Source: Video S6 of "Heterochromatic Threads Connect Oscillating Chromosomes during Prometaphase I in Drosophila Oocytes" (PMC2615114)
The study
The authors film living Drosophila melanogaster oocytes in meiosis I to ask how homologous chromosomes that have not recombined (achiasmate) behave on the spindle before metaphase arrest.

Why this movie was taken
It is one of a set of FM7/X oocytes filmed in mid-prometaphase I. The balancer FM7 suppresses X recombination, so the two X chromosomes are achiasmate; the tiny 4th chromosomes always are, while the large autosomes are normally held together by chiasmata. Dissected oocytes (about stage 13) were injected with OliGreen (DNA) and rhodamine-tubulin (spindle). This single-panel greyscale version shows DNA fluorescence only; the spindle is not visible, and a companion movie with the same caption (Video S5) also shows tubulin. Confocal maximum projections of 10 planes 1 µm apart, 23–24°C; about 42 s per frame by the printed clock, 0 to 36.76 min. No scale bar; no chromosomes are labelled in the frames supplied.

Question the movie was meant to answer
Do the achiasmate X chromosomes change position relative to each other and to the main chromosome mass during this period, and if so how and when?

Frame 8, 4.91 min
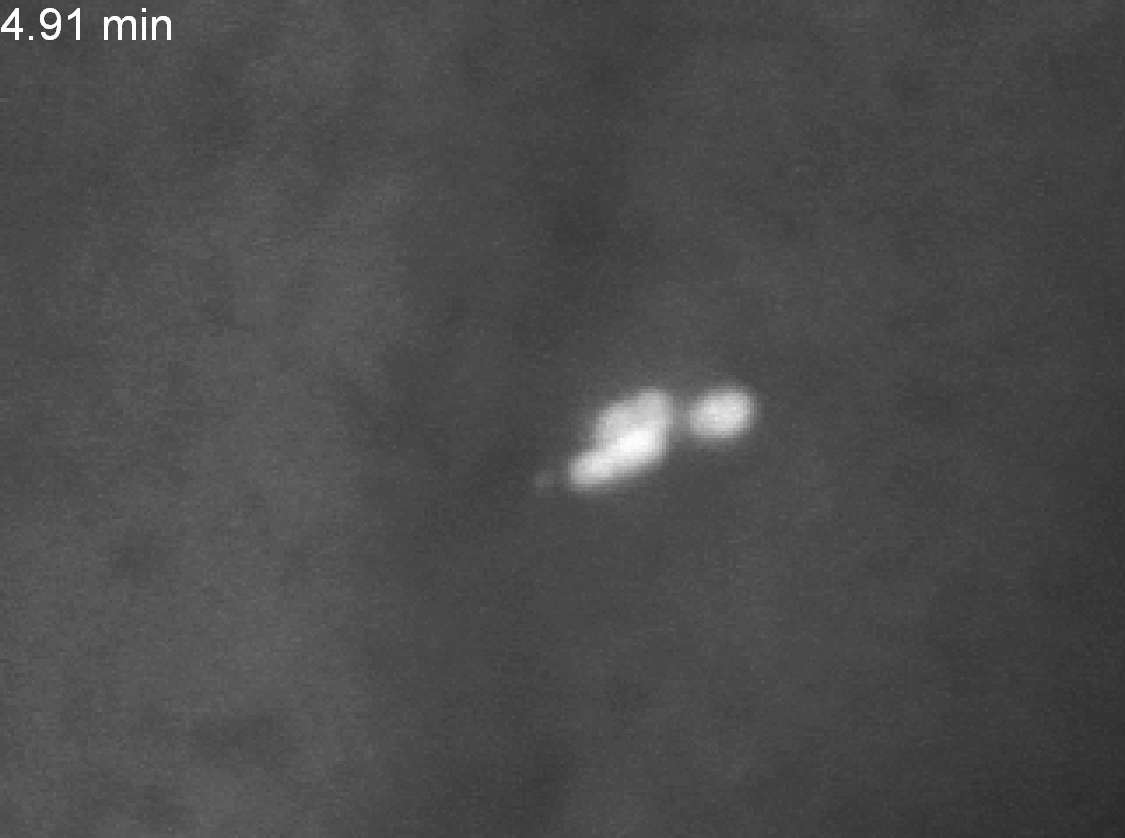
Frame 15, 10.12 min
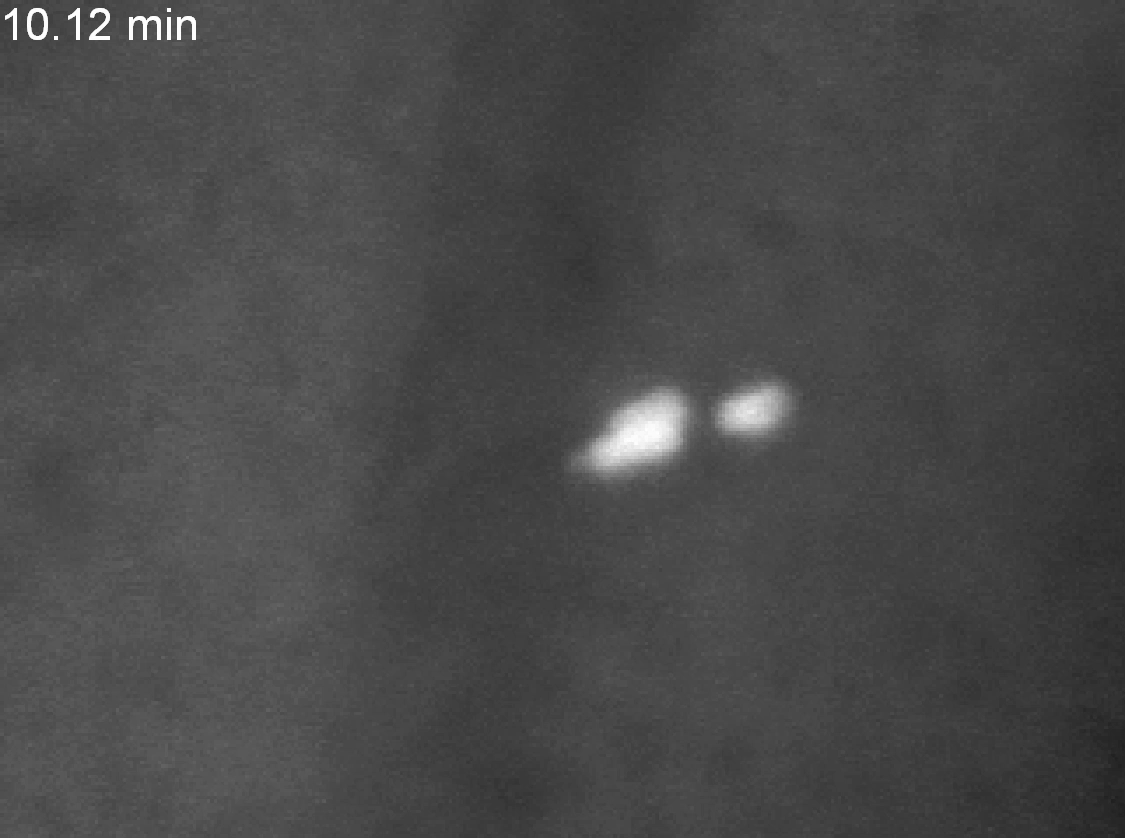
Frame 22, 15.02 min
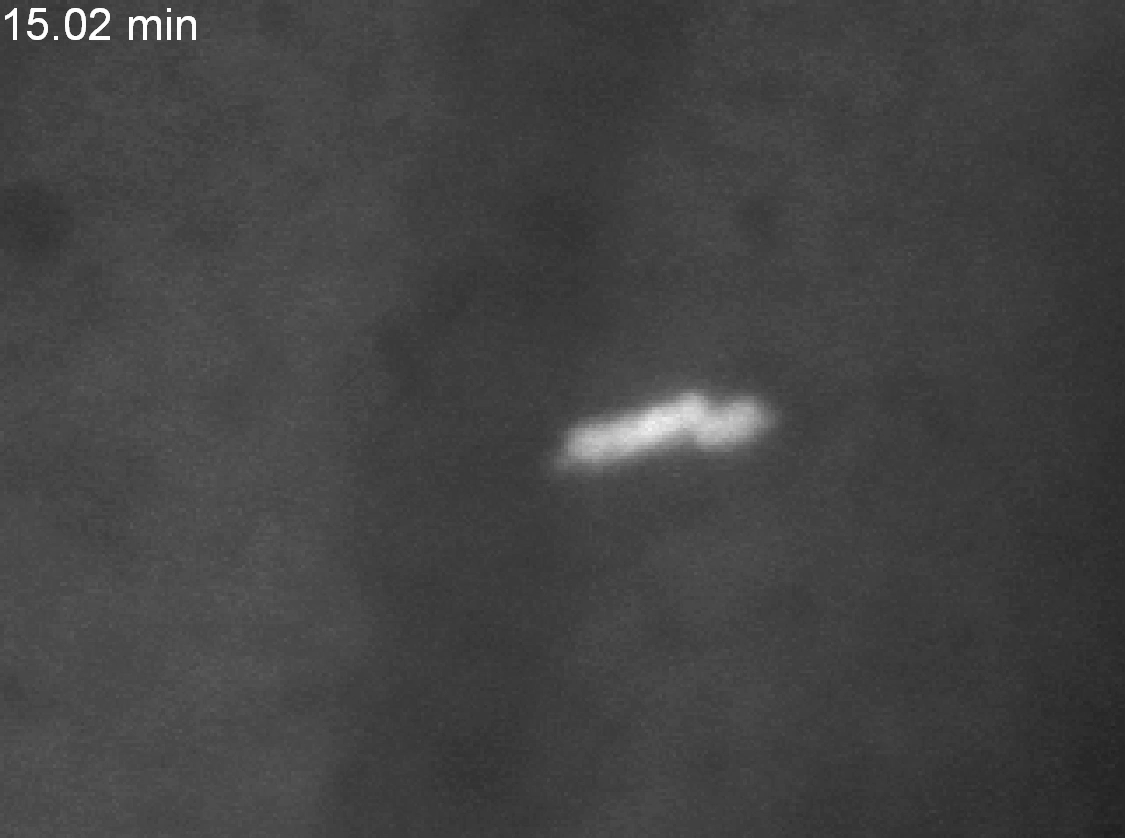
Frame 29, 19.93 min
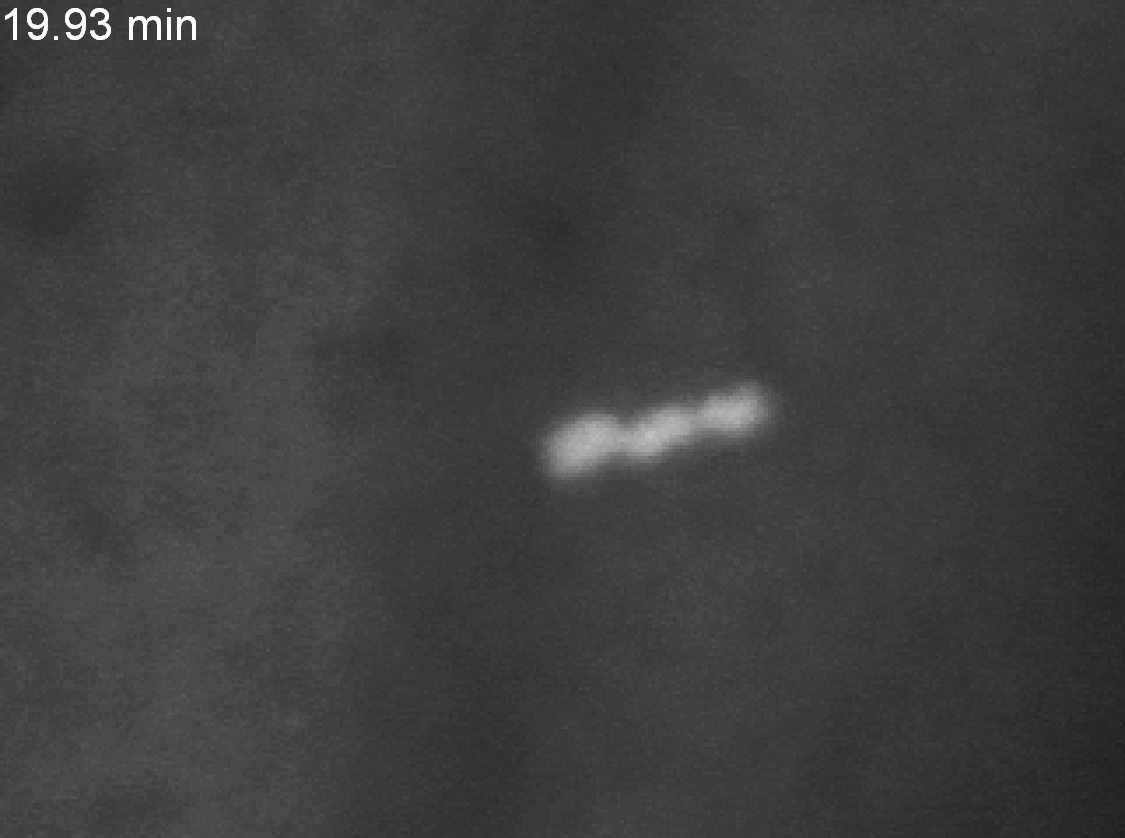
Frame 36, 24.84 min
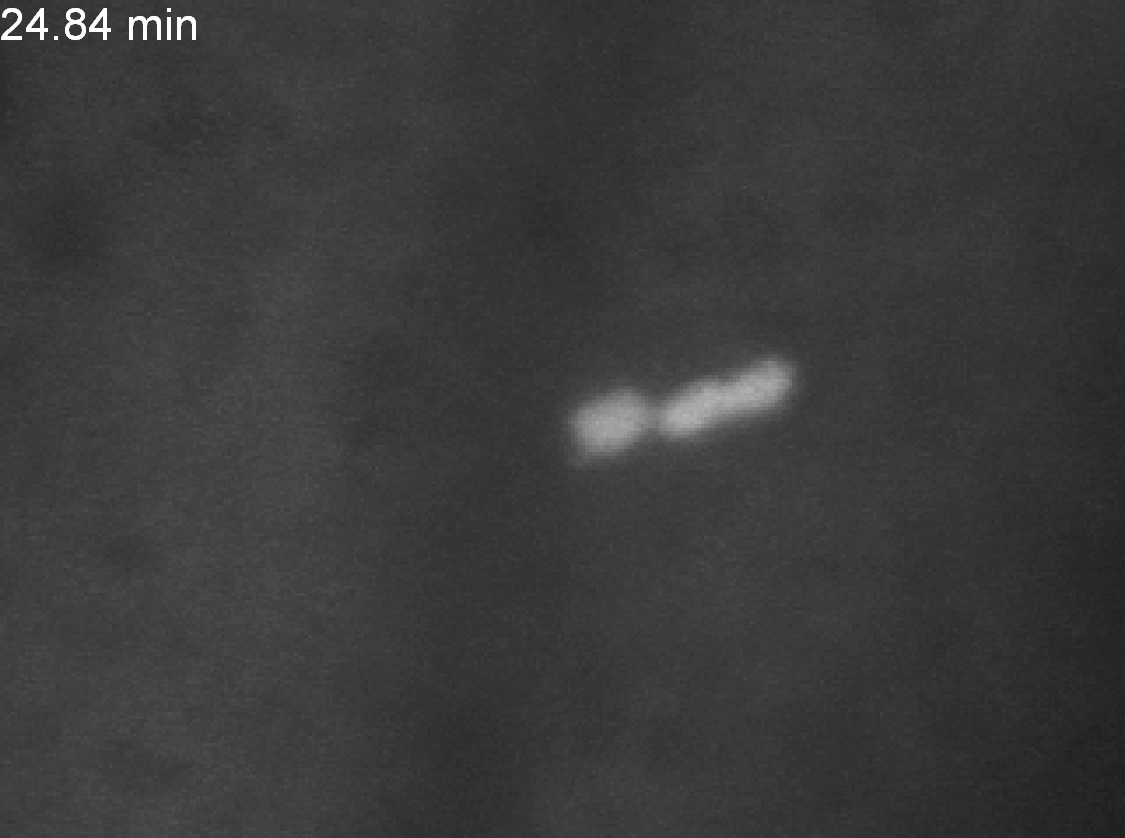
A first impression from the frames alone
The middle body appears to change partners: the break moves from one side of it to the other while array length changes little. Seen: at 10.12-11.52 min the gap lies between the main mass and the X candidate. The main mass then lengthens, contact forms by 13.62 min, and a new constriction appears at 16.42 min on the 4th side. By 22.73 min the near-break lies there, and the middle body is continuous with the X candidate. The notes measured only small changes in overall length across this series. Inference: the array was not simply opening and closing. Chromatin that first associated with the body nearest the 4th moved along the spindle and joined the X material. If it is an autosomal bivalent (the DNA shares in the notes, about 34-37% for each of two bodies, allow this), then a chiasmate bivalent is shuttling along the spindle axis, a behaviour the study set out to test for achiasmate chromosomes. Alternatives are tilting in depth or an X sliding inside the projected mass.

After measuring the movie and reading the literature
Two autosome pairs slip apart along the spindle
In one fly egg cell, two large chromosome pairs that lay side by side slid apart along the spindle, so that one came to lie against the X chromosomes; the paper already describes this behaviour as slippage of the autosomes.

What could not be tested comes first. There is no chromosome label or z-stack, spindle ends were too noisy to use as a reference, and the X/X movie opened is of an earlier stage. Identity and cause are therefore inferred.

In this FM7/X oocyte the DNA first lies as one large mass and one smaller separate body. From frame 9 to 19 the mass holds 68-71% of the signal. Between frames 17 and 25 the mass lengthens, meets the smaller body, and a new constriction opens on its far side. The X-side neck fills from about 0.1 to 1.0; only then does the 4th-side neck fall from about 1.0 to 0.51, and to 0.38 by frame 33. The three resulting bodies hold 0.34-0.38, 0.31-0.37 and 0.27-0.31. The first reader saw a real event, though the row's length is not constant (191-240 px).

The simplest biology is that two chiasmate bivalents, first side by side, slide past each other into single file. The mass lengthens and narrows as expected. The middle body has too much DNA to be a single X, and rotation in depth would need implausible hidden depth. Video S7 gives almost the same three-way split, and there the authors label the Xs and call the other two bodies separated autosomes (Fig. 4G).

One result went against the reader's interpretation. The centre of the two large bodies stays about as far from the X before as after (104-124 against 114-121 px). The bivalents part about a common centre; one did not simply travel over to join the X. Full contact coincides with a brief inward move of the Xs, and that neck partly reopens by frame 27. 'Changing partners' is a description of gaps, not of attachments.

Counting this oocyte, 3 of 4 FM7/X mid-prometaphase oocytes viewed show separated large bodies (S6, S7, S9; not S4), S9 mostly by eye. The specific order of gaps occurs in 1 of 4. I claim nothing beyond these oocytes.

The source paper reports the phenomenon: slippage in 11 of 16 such oocytes, complete separation in 10 of those 11. A later paper names it autosomal slippage and counts it in gamma-tubulin mutants. What the source does not mention is that the S5/S6 oocyte shows it too; its text on this oocyte covers only the Xs. Whether returning Xs drive it, as the authors propose, cannot be decided here because the two movements overlap. The finding is an unlabelled example of a published behaviour.

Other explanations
1. One X sliding inside or across the mass, so that the middle body is X material (about 4%). For: X crossings occur (3/19 FM7/X oocytes in the paper) and the Xs later take opposite sides here. Against: a single X should carry about half of the 29% X share; the middle body carries 31-37% and the right body keeps 27-31%.

2. Tilt or rotation in depth (about 4%). For: only a projection exists, and a stack in depth could unfold. Against: a rigid row cannot open one gap and close the other. For a rigid side-by-side pair plus X, the X distance of 124 px falling to about 119 px allows only about 16 degrees of rotation; widening the pair spacing from about 40 to 91 px would then need roughly 190 px of hidden depth, more than the whole autosome-X distance (my arithmetic). Not tested in z.

3. Stretching of one mass or parting of homologs of a bivalent (about 2%). Against: two compact bodies persist f24-39 and rejoin a compact mass by f46-53.

4. A physical link between the inner bivalent and the X pair, rather than mere contact. Untested. Against: the X-side neck partly reopens in f27-34.

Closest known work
PMC2615114 (source, opened): same phenomenon, same genotype and method, counted, with an example in Fig. 4G. Left over: only the sequence of gaps in this one oocyte.

PMC3154956 (passages opened): names physical separation of chiasmate autosomes 'autosomal slippage'; 42% and 23% of gamma-Tub37C mutant prometaphase oocytes, 2 of 44 in wild type; live imaging shows bivalents separating. Mutant-driven; no contact with the X described in the passages read.

PMC2631148 (opened): commentary on the source; X movement and threads, no slippage.

PMC4207608 (passages opened): Top2 knockdown; no slippage in the passages found.

PMC4608789 (abstract opening only): kinetochore attachment in fly oocytes; possible mechanism only.

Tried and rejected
- Pole-referenced positions from S5 tubulin: end estimates jump by tens of pixels, so movement relative to the poles is not claimed.
- Automatic valley splitting gave spurious necks in some frames (f3-5, f27, f36-39); fixed-window neck ratios were used instead.
- DNA shares in S9: the attempt failed beyond the first frames because the bodies drift out of my window and the background is steep, and the enlarged view was cropped for the same reason. In f2 and f3 the right body holds 0.31 and 0.32 of the signal; otherwise S9 rests on full-frame viewing.
- Shuttling of one bivalent towards the X: rejected as worded by the fit-free centroid test.
- Total DNA rise on unstacking: masked by bleaching.
- No micrometre scale, as S6 has none. First script failed on a missing module.

